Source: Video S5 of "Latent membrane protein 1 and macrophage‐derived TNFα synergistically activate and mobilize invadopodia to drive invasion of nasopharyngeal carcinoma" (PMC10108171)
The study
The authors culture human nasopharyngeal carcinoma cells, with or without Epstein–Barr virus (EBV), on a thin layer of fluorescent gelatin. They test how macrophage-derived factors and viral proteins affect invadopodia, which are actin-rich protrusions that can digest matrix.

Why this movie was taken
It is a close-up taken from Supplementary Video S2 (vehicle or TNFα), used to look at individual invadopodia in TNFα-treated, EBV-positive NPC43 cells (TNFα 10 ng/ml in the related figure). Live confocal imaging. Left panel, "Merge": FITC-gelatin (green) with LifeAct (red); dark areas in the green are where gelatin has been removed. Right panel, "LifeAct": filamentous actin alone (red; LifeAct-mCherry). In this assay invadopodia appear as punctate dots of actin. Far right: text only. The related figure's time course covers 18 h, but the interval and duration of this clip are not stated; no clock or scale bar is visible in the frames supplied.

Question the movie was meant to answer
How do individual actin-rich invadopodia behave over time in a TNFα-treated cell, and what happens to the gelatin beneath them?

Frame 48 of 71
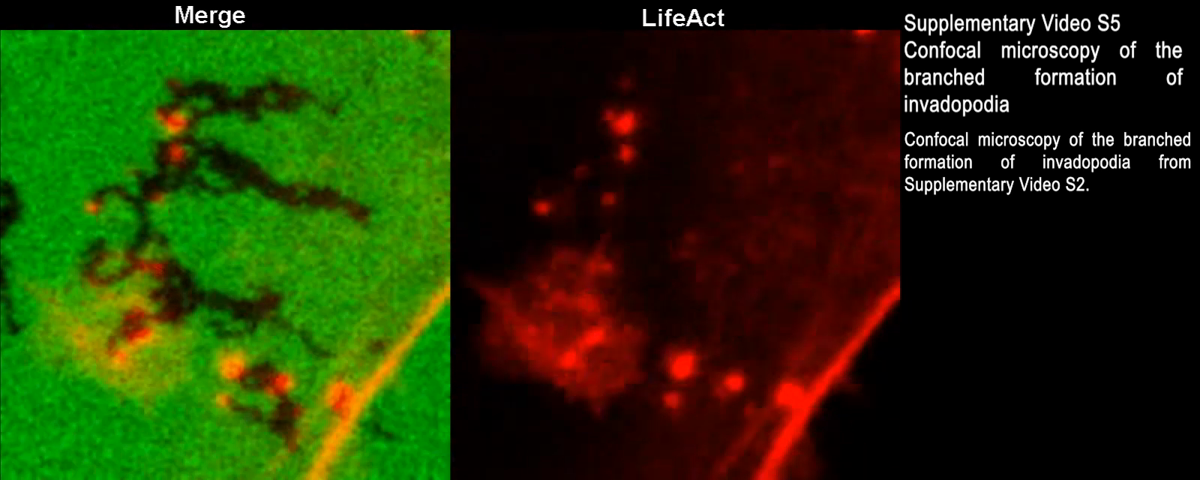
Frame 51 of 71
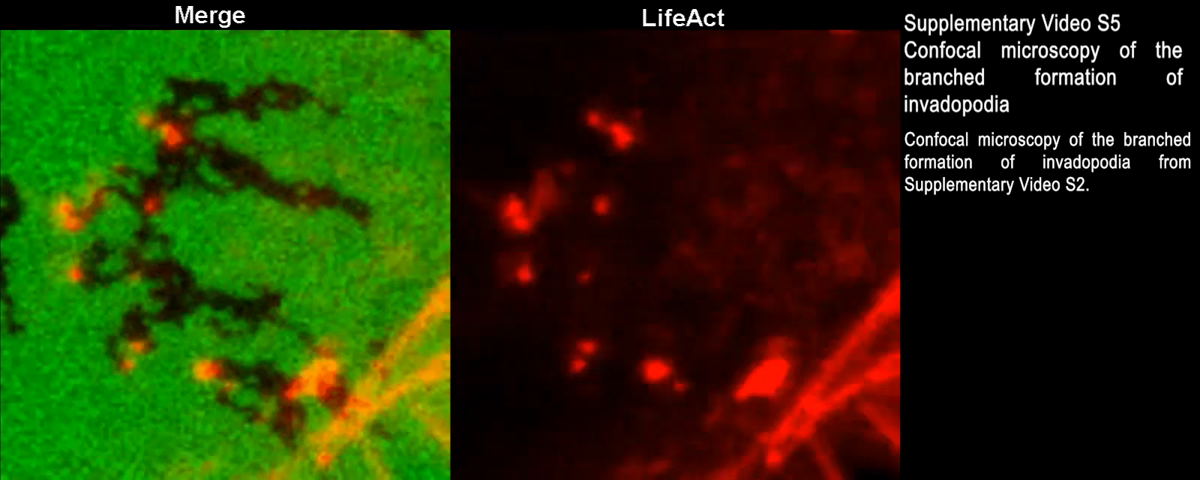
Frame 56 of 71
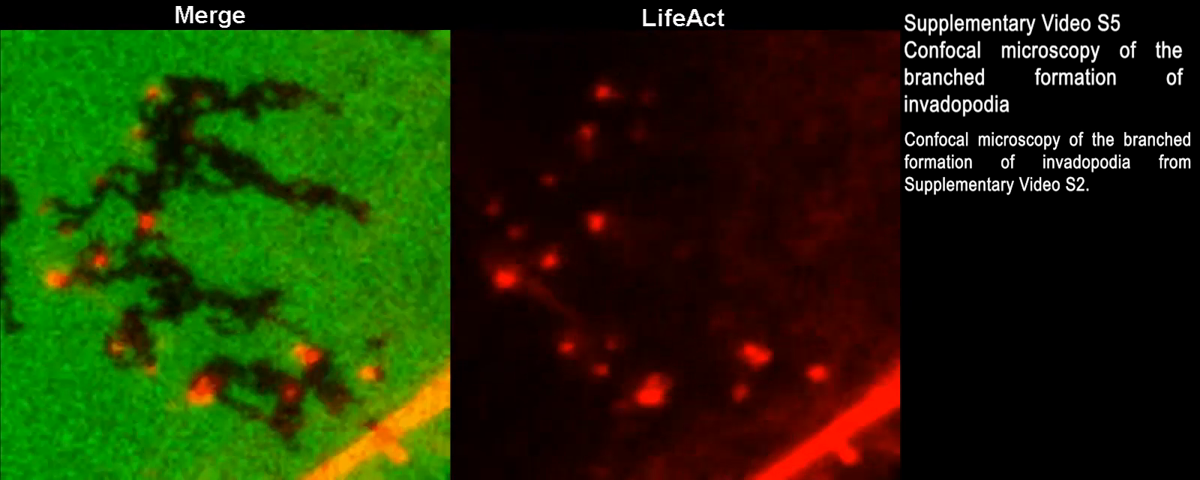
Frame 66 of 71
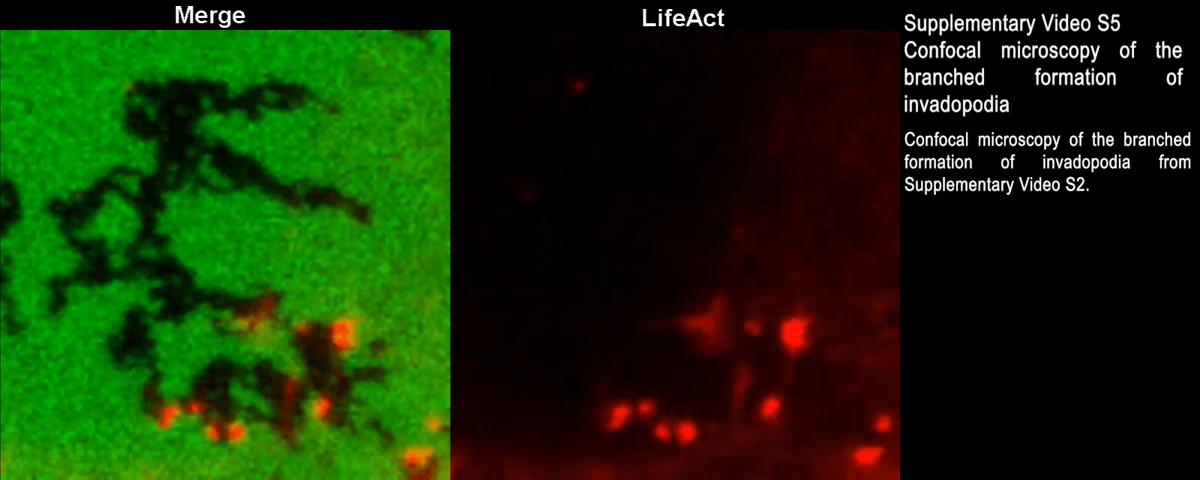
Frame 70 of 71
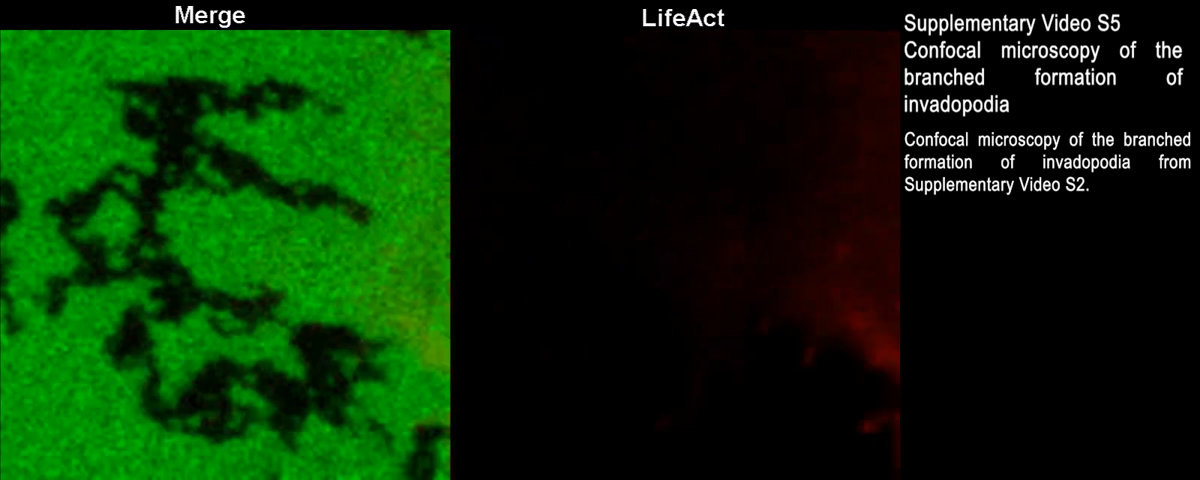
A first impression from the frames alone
Brief broad actin bursts recur at invadopodium sites, and cores are left rearranged. Seen: spiky LifeAct meshworks many core-widths across appear around cores at frame 48, at frame 52 (two sites), at 61-62 and at 67, and are gone within one or two separate images. Gelatin beneath them stays largely fluorescent outside the tracks, and discrete cores are present afterwards, often in new positions. The site changes from burst to burst while returning to the same core region. Inference: invadopodia may act as pacemakers of an excitable ventral actin wave, and the wave may reseed cores. Distinct short-lived rosettes are known elsewhere; starting at degrading cores and redistributing them would be the new part.

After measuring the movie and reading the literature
Brief actin flares beside invadopodia, not proven waves
In one TNFα-treated nasopharyngeal cancer cell, broad spiky sheets of actin flashed up four times, for about five to ten minutes, beside matrix-digesting dots, and they look more like flares of wider membrane activity than waves shown to be started by the dots.

The clip follows digesting actin cores in one TNFα-treated NPC43 cell. The first reader saw brief broad actin bursts and proposed that invadopodia pace an excitable wave that rearranges them. That mechanism needs second-scale imaging, signalling markers and inhibitors; none exists here, so it is untested, and the indirect tests available did not support it.

The bursts themselves are real: four of four episodes, five patches, one cell. Without repeats the clip has 59 images mapping one-to-one onto Video S2, about 5.2 minutes apart by Figure 2C. Broad patches at frames 48, 52 (two), 62 and 67 rise three- to seven-fold; two of five are still partly raised one image later. Gelatin beneath is not lost faster by the next image in three of three testable episodes, although the frame-48 area ended more digested than its surroundings, 22% against 14%.

Rearrangement is inconsistent. Core change exceeded controls in two of four testable patches (48, and 62 where cores were being lost), not in the two at 52, and a site without a large burst changed as much. Origin at cores is not shown: none of five patches overlaps earlier cores significantly. Yet the summed overlap, 16 against about 8.8 expected, leans toward cores, so an association is not excluded.

Uncropped, the cores line the inner edge of a C-shaped actin-bright region facing a dim gap. Broad actin outside the crop accompanies or follows three of four episodes, and the fourth lies at an edge free one image later. Hours before, an island with a bright moving rim crossed the same cell. I infer that the bursts are flares of wider protrusive actin activity, at about 50%. Against this, only the frame-48 patch lay largely (46%) on near-dark area; the others had 0-19%. Core-associated clouds (22%) and an overlapping cell (15%) remain open.

Independent repetition is weak: none clear and one possible in four other movies. S4, measured, has none at cores; S8b shows smaller blooms; S1, S8a and the vehicle cell were sampled too sparsely to call absence.

The paper uses the clip for splitting tracks; passages read and Figure 2 do not mention bursts. The nearest opened paper reports ARF6-driven ventral rosettes in breast cancer cells that spread as waves, vanish in minutes and do not digest gelatin. What is left as new is only the setting, in one cell.

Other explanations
1. Core-associated actin cloud or rosette assembly, about 0.22. For: flares at 51, 52 and 60 thicken around cores; cores under patches 16 vs about 8.8; S8b blooms. Against: 48 and 62 are spiky sheets far wider than cores, and no placement test is significant alone.
2. Invadopodia as pacemakers of an excitable wave that reseeds cores (first reader), about 0.08. For: the same surplus; centroids 14-20 px from a core; 2 to 7 cores across frame 48; core change above controls in 2 of 4 patches. Against: 0 of 5 placement tests significant; ordinary core movement in 2 of 4 patches; similar change at a site without a large burst; broad flares elsewhere in the cell. Origin and propagation never observed.
3. Second, partly overlapping cell or its edge moving in the gap, about 0.15. For: disc and gap look like separate territories, dim neighbour close by. Against: after image about 160 there is one spread cell with a common rim. No membrane or nuclear label to decide.
4. Focus, compression or display artefact, about 0.03. Against: local, structured, present in S2 and S5.

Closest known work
PMC4370635 (Marchesin 2015; opened, passages read): nearest. In MDA-MB-231 cells on cross-linked gelatin, hyperactive ARF6 (also EGF or Rac1 hyperactivation) gives ventral F-actin/cortactin rosettes that expand as waves, vanish in a few minutes, often merge with a nearby cell edge and are not associated with gelatin degradation. Same: minutes-long broad actin in a carcinoma cell, without fast digestion. Differs: TNFα-treated EBV-positive NPC43, irregular spiky sheets not rings, ventral position and expansion not shown here, in a cell digesting through mobile cores. Left as new: only the setting, in one cell.
PMC3857171 (v-Src invadosomes; opened, passages read): actin cores joined by an actin cloud; differs in being rosettes and dynamin-focused.
Not opened, abstract openings only: PMC3206032 (adhesive ventral F-actin waves), PMC5765046 (podosome rosette fission), PMC4289068 and PMC5481797 (dorsal ruffle waves), PMC7140849 (theory of basal waves and podosomes).

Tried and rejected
Repeated frames as false persistence: about every sixth, removed. Whole-frame brightness or focus change: patches are local. Fast burst-linked gelatin loss: not found, but the later reading at frame 48 goes the other way. Consistent core rearrangement: 2 of 4 patches only. Core-triggered origin: no significant patch; the null uses non-independent placements, and cores are poorly detected inside bright patches. Automatic screen of the whole S2 cell: 1,476 flagged patches dominated by moving lamellae, unusable as a count. Sizes in µm not given: no reliable scale in the clip.

